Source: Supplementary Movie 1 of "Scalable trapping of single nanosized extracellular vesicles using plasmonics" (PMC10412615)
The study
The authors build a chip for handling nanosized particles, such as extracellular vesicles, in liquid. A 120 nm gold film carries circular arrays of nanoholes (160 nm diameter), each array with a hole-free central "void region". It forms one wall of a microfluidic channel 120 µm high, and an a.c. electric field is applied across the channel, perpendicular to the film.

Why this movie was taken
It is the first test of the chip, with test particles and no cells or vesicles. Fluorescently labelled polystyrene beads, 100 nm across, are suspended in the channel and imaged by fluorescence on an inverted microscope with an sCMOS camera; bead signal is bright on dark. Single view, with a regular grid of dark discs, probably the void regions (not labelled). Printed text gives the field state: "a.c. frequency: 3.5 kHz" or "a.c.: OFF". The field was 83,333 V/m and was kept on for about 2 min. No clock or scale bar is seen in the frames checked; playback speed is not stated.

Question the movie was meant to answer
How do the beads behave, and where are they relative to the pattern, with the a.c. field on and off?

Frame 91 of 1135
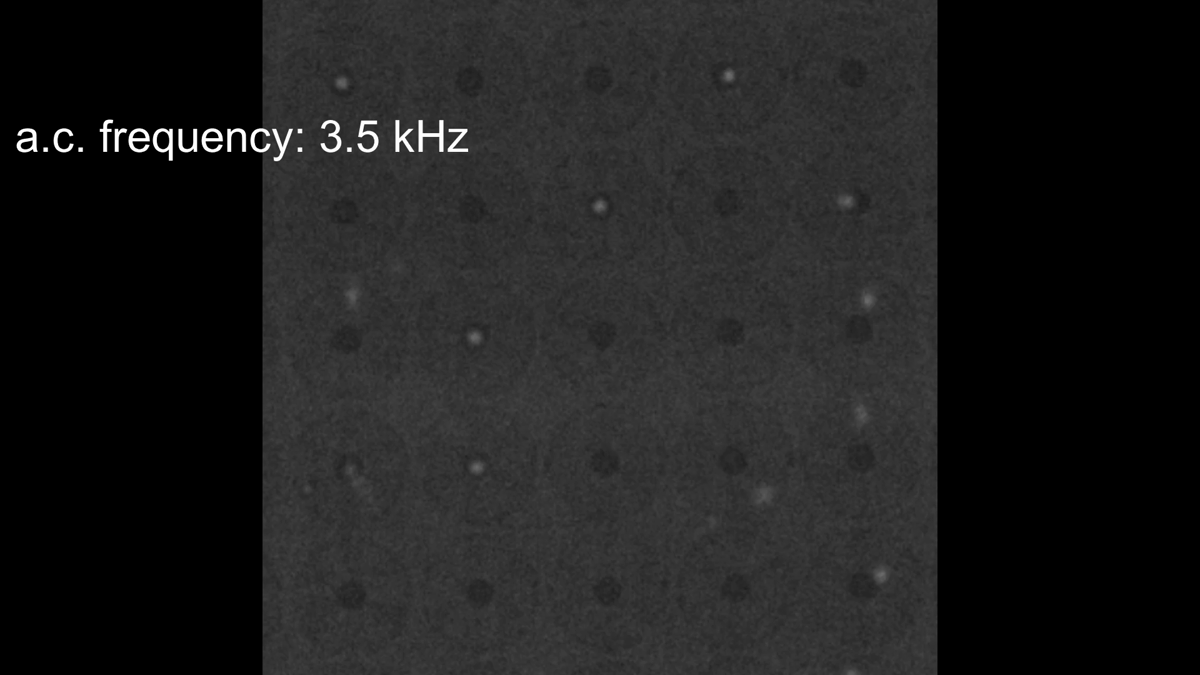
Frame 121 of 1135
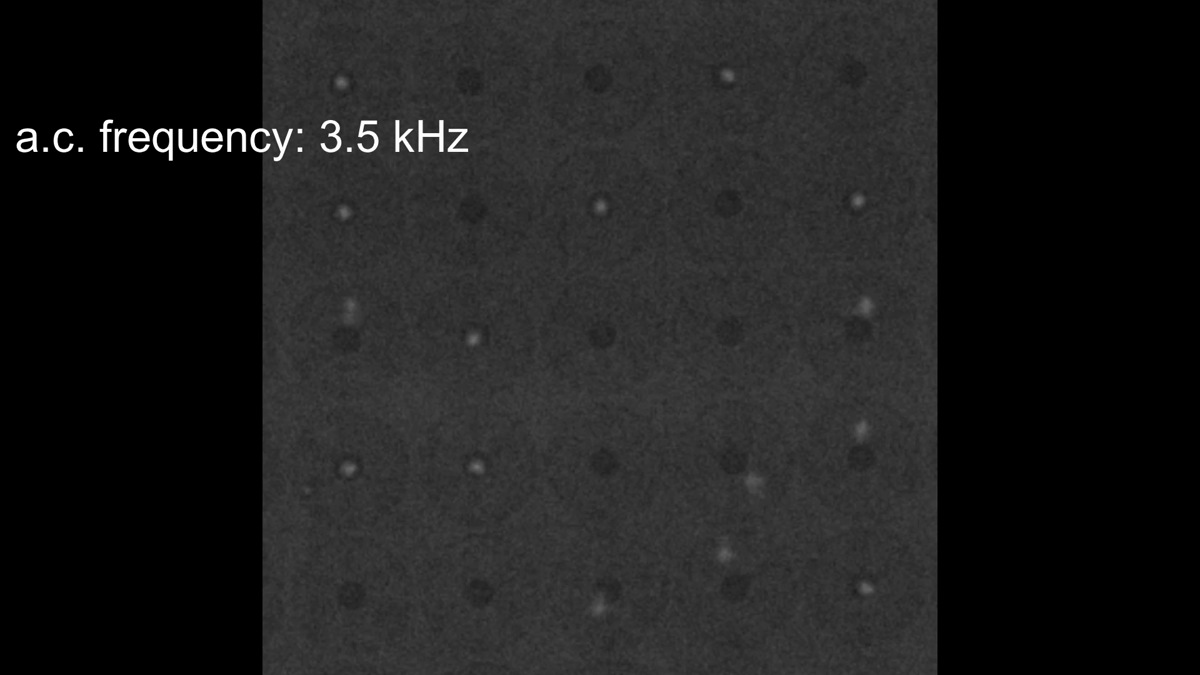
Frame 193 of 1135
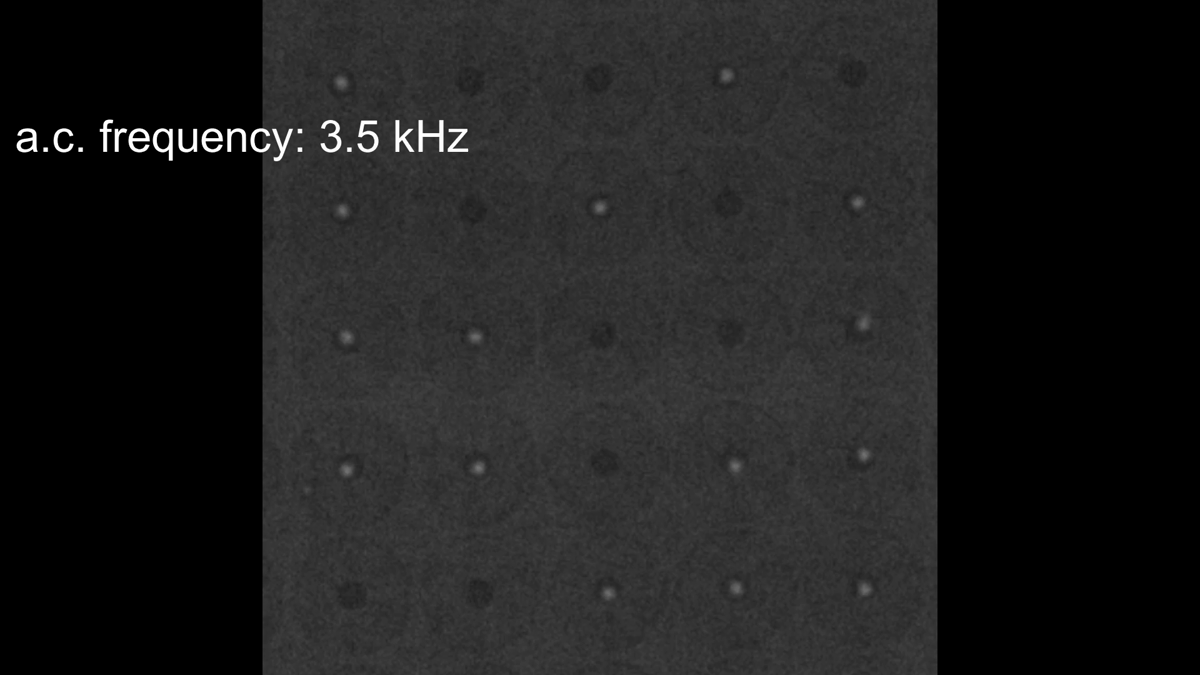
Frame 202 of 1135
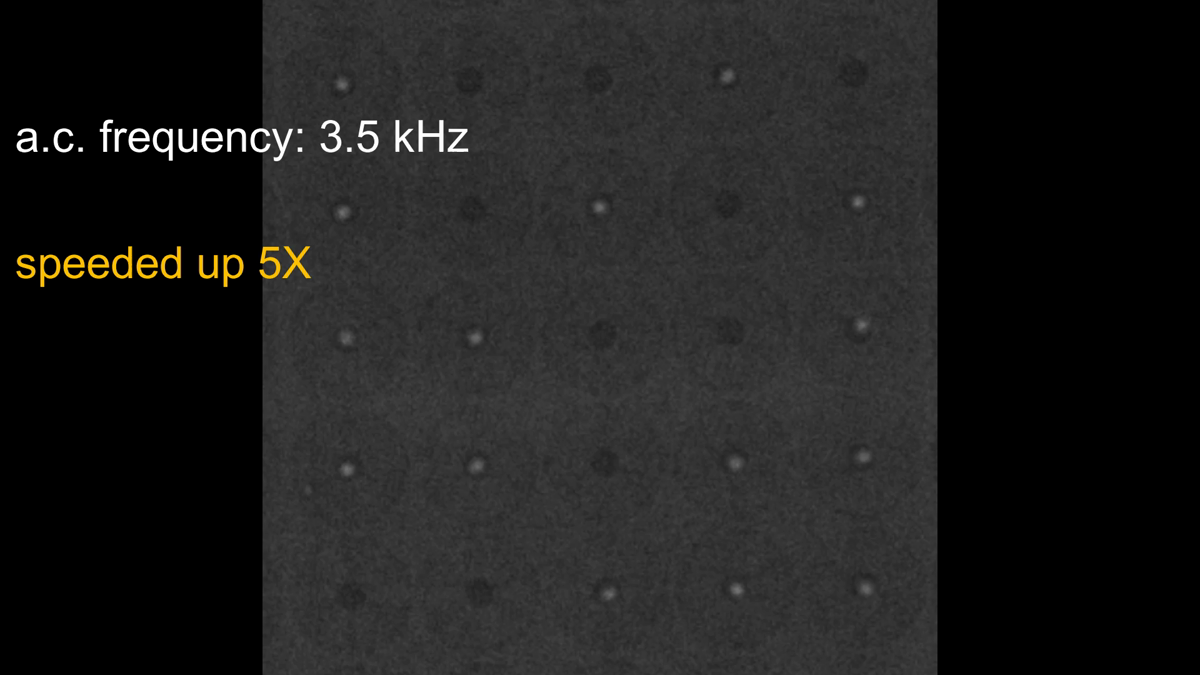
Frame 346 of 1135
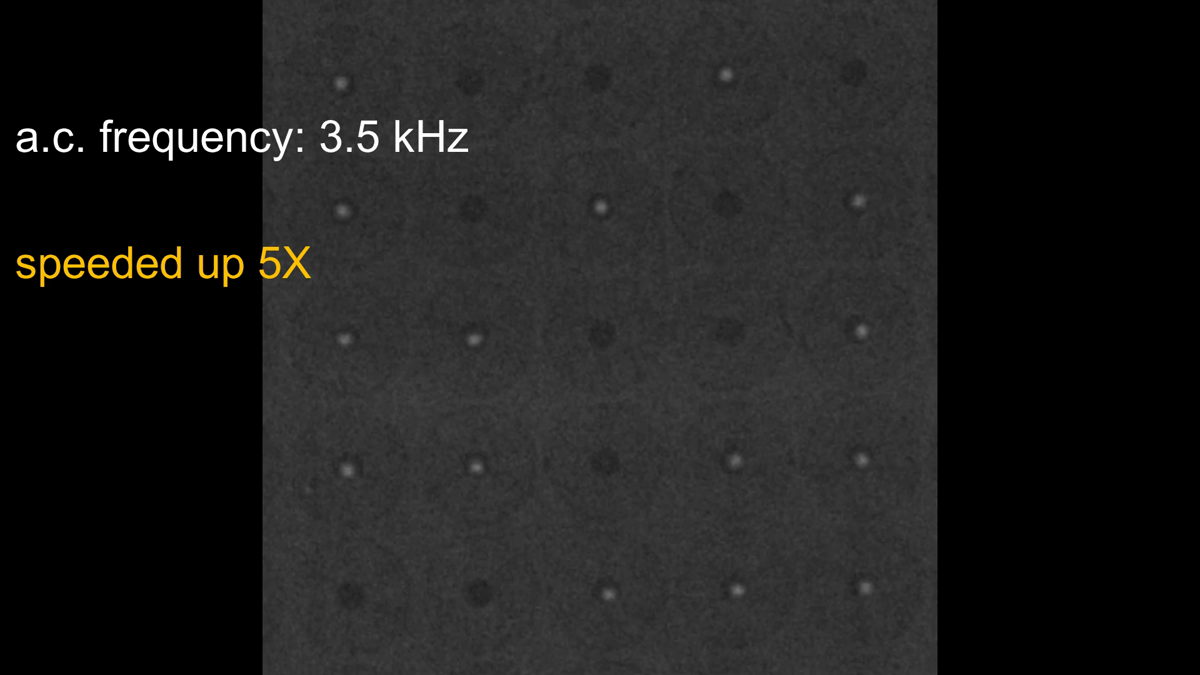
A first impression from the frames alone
Held beads are far more tightly confined than the flow that delivered them can explain. Seen: the late beads come in slowly and roughly in proportion to their distance. The row-4, fourth-void bead covers about 23, then 15, then 7 contact-sheet pixels from centre at frames 91, 121 and 163. With the notes' timing of about 0.3 s per fresh image, that is a convergence rate of only about 0.5 per second. The last bead also creeps slowly inside the rim (frames 202 to 213 at 5x). Yet, by the notes' measurement, held beads jiggle by only 6% of the void radius and independently from one image to the next. Established: a bead with D of about 4 µm²/s in a linear converging flow spreads to sqrt(D/k), here about 3 µm, and stays correlated for about 1/k, here about 2 s. After switch-off the patches cross from one side of a void to the other within a few images, so 3 µm is probably not small compared with a void. Inference: the delivering flow looks much too weak, possibly by orders of magnitude in stiffness. Either a separate tight sideways trap acts only near the centre, or bead mobility collapses near the gold, or part of the measured jiggle is localization noise or blur-averaged motion. This goes beyond the notes' picture of sideways flow confinement plus a vertical pull.

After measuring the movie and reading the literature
Held beads wobble less than slow arrival predicts
Held 100 nm beads wobble little and forget their position faster than the slow arrival of five of the fifteen predicts; those five also wander sideways surprisingly little while still travelling, which hints at reduced mobility near the gold, but image blur and a tighter central trap are not excluded.

Limits first. The exposure time is unknown, so blur could not be tested; the moment the field was cut is unknown; the approach was measured in one movie only.

Fifteen 100 nm beads settle over hole-free discs in gold and stay about two minutes. The first reader noticed that they wobble too little for the slow flow that brought them. I tracked beads on fresh images only.

The tight hold is real in 15 of 15 beads: 0.8 px per axis, 5% of the void radius or about 0.1 um, independent between beads and with almost no memory between images (0.014 +/- 0.009). Synthetic spots scatter by 0.12-0.28 px, so this is mostly not measurement noise. Five of 15 beads arrive slowly, losing 14% of their distance per image far out and 55% near the centre; eight arrive faster, losing 83% near the centre. So the rate is not constant and the mismatch is clear only for the slow five. A linear flow at the measured rates predicts image-to-image correlation of 0.44-0.76, which held beads do not show.

Why? The reader offered a central tight trap, low mobility near gold, or noise and blur. The five slow beads, 5-50 px from the centre, make sideways steps of only about 1.2 px, where simulated bulk diffusion gives about 10. That favours low mobility. But sideways MSD is flat in two of the five and rises in three, so I do not claim that they jitter exactly as held beads do. Their spots are also often wider than held ones, which suggests defocus or motion within the image.

At switch-off beads leave one after another: 14, 13, 7, 3 and 0 of 15 remain at frames 965, 975, 985, 995 and 1005, within 3 px of their hold points. Surface holding would do this, and so would a field that fades slowly. Movie 7 mostly does not repeat it: 27 of 33 sites printed go together and 6 go one or two images later.

My best reading is reduced sideways mobility near the gold, at about 40%, with blur in a stiffer trap at about 30% and a tighter centre at about 20%. The cause is untested, and wall drag alone is too weak.

The tight hold repeats in Movies 2 and 7. The paper plots hold scatter for vesicles and models the flow well; its 0.3 pN drag implies some 300 um/s by my arithmetic, against roughly 1-8 here. The nearest other paper opened, PMC13002945, measures diffusion after release, not under the field. Short-exposure tracking with a recorded voltage trace would decide.

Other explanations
A. Blur-averaged motion in a stiffer trap than the approach suggests (about 30%). For: wide spots (about 0.6 um), unstated exposure; with bulk D and full exposure a 0.1 um centroid spread would hide a true spread near 0.3 um; wider travelling spots. Against: needs k of tens per second, while measured drift at 2.5-5 px is 2-3 px/image; does not explain small transverse steps in transit.
B. Separate tight trap near the centre, or stiffness rising sharply inward (about 20%). For: measured rate rises inward in slow beads; held beads forget position in one image. Against: similar-sized sideways scatter is seen 5-50 px out in 5 slow beads; held spread does not depend on arrival speed.
C. Localisation noise (under 5%): 0.12-0.28 px controls against 0.8 px for held beads; up to 0.4 px for travelling beads, so it can add to their scatter.
D. Stage shake, drift, bleaching, repeated frames (under 2%): excluded by common-motion, drift and amplitude checks on fresh images.
E. Flow confinement with ordinary linear convergence (about 5%): at the measured rates predicts lag-1 correlation 0.44-0.76 and, with bulk D, a far larger spread.
For the staggered release alone: a slow ramp-down of the field, with a spread of thresholds, is about as likely as surface holding.

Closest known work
PMC10412615 (opened; source): same device, hold histograms for vesicles, no comparison with arrival speed. PMC13002945 (opened by keyword) is the nearest other paper: same flow plus surface-force picture; MSD after the field is cut, with one EV at 5.32 um2/s. In the passages read it does not compare held jitter with approach rate or report mobility under the field. PMC7408174 (not opened, abstract start): DEP crossover and electrohydrodynamic drag, different geometry. Other searches gave nothing closer. Left as new: the mismatch between arrival rate and hold memory in 5 slow beads of one movie, and their low sideways wander. Wall-hindered diffusion and blur bias in trap stiffness are established knowledge, not looked up here.

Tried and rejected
Stage shake, drift and bleaching. Localisation noise as main cause. Hopping or heavy tails in held positions (kurtosis 2.75-2.90, maximum excursion 3.6 px). Different held spread for slow and faster arrivals (none). Linear converging flow at measured rates (wrong autocorrelation). My own first wording, that travelling and held beads jitter alike, was dropped because 3 of 5 beads show rising MSD. Conical constant-speed trap was considered on paper only. Movie 2 bright-field frames failed the fit and were excluded.

